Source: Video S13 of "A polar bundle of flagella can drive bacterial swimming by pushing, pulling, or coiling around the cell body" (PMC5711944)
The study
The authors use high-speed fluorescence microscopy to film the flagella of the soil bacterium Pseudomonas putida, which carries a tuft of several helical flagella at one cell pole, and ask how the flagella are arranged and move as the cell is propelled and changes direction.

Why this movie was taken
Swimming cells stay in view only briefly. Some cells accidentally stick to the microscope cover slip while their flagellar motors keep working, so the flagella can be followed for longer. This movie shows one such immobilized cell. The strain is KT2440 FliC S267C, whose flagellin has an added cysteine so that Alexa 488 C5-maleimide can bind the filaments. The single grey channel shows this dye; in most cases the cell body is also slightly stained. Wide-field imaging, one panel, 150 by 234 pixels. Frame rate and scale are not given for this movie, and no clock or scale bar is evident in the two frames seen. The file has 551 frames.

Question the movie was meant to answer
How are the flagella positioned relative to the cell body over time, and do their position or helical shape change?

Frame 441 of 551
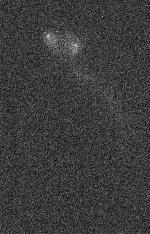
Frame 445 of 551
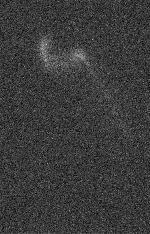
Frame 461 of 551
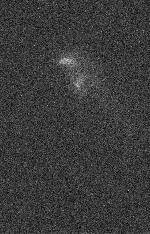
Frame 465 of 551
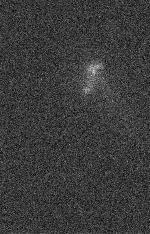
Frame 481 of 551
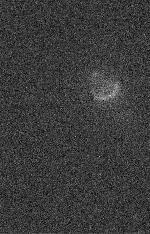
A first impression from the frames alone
The tuft goes from pulling to wrapped with no pause or motor reversal. The S-shaped pulling helix (456) loses its outer turn (461), becomes a short bar across the body line (465), then a C (472) and a cup (481). My notes followed the wave moving the same way throughout. Both other changes of arrangement in this movie, wrapped to push and push to pull, follow a standstill and a change of wave direction. This one looks like a mechanical instability of a running bundle. Models of this species predict buckling under clockwise torque (PMC9021275). That this is the cause here is inference, because torque is not measured.

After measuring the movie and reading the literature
Flagellar bundle folds back without visible motor reversal
In one stuck bacterium, filmed through one such event, the bundle of flagella folds back from in front of the cell to wrap around it with its wave travelling the same way before and after; a short pause inside the fold cannot be ruled out, and the authors already describe this switch as needing no motor reversal.

One stuck Pseudomonas putida cell holds its flagellar tuft in front as a pulling helix, then folds it back over its body. Did the motors pause or reverse? This is one event in one cell.

First, what could not be settled. The claim needs the phase of rotation in every frame of the fold. I tried this and it is not decisive. An automatic crest detector skips the expected beat near frame 461 in 9 of 9 settings, and the interval from the last pulling crest (452) to the first clear wrapped one used for timing (497) is 3.5-3.7 turns, not a whole number. Four quick turns fit if a crest seen by eye at 461 is real; three turns with a delay of 6-9 frames also fit. Frames 476-485 are slow, though similar plateaus recur in steady wrapped rotation. Image change is large in 456-465, but folding itself would produce that. So 'no pause' is not shown.

What is seen. All frames are distinct. The sequence of S, bar, C and cup is as the first reader described. The wave travels towards the far pole before and after the fold, and the other way during pushing. The period is similar on both sides: 12.1-12.9 frames pulling, 12.1-12.2 wrapped. Nothing like the long stops at 40-92 and 105-130 occurs. A sustained reversal is therefore unlikely.

Other movies. S10, the one comparable fold with enough time resolution, shows no evident stop by eye, but my numerical test there failed its control. S12, wrapped to push, shows the wave stop and reverse, as Fig. S3 marks. S9 is too slow to test and S11 was only sampled.

The cause is untested. Buckling of a driven bundle fits models and stator mutants, but torque is not measured and rotation did not quicken before the fold. A small tilt of the cell is not excluded: the body streak stays equally bright through 464, but its fitted slope changes.

The finding is in the source paper, which says that the change needs no switch of rotation, contrasts it with turns that need at least a stop, cites this video for the case without a shape change, and proposes an instability. What I add is turn timing in one cell. The similar rates before and after wrapping differ from the 200 and 50 Hz quoted and from the simulated drop, but rates vary as much within the push phase of this cell, so this is a lead and no more.

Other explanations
1. Short pause or slow-down inside the fold: not excluded; a 6-9 frame delay with three turns fits the beat gap, and 476-485 is slow. Against: 461 crest by eye; similar slow plateaus in steady wrapping. About 25% for a pause over 3 frames, 10% more for a shorter one.
2. Brief reversal within 456-473: direction cannot be followed there as the shape collapses; nothing seen that needs it. About 7%.
3. Some filaments of the tuft stop or reverse and drag the rest: filaments not resolved. About 8%.
4. Whole-cell tilt: the distal body signal is flat through 402-464 (2189, 2230, 2256), but its slope in 456-464 is 0.04 against 0.25-0.28 just before, and later windows (signal 3156-6165, slope 0.34-0.61) are contaminated by the bundle. The test is weak. A contribution about 10%, as whole cause about 4%.
5. Polymorphic change: authors say coiled throughout; pitch and radius not measured by me. About 8%.
6. Repeated or spliced frames: excluded.
Rivals overlap and do not sum to one.

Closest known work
Nearest, opened: PMC5711944 (source) - same event, same movie, same no-reversal claim, same instability idea. Left as new: only per-turn timing of S13.
PMC9021275 (opened, passages): simulation, pull buckles to wrapped above a clockwise torque threshold and rotation rate drops there; I see no clear drop in this one cell.
PMC9765564 (opened, passages): stator mutants, wrapping impaired without MotAB, partly restored at higher viscosity; population statistics, not single folds.
PMC6299084 (opened, passages): Shewanella, wrapping from instability of the basal filament at high torque; one flagellum rather than a tuft.
PMC5474801 (tried, not available): original Shewanella paper. PMC6158295 (abstract only): Helicobacter suis extended and wrapped bundles.

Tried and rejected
Withdrawn from my first version: 'no beat is lost', because 9 of 9 automatic settings miss the 461 beat and the total gap is 3.5-3.7 periods. Total frame-to-frame change did not separate stop from rotation. Template phase has low scores before 474 (0.25-0.8) and is only used as a hint after it. Lag-2/3 test on S10 and S12 failed its own control. Body-slope test is weak. The reader's 'both other changes follow a standstill' holds for wrapped-to-push (stops about 40-92 and 105-130); before push-to-pull the wave slows strongly (335-395), but lag-4 correlation (0.75) stays below that of a full stop.

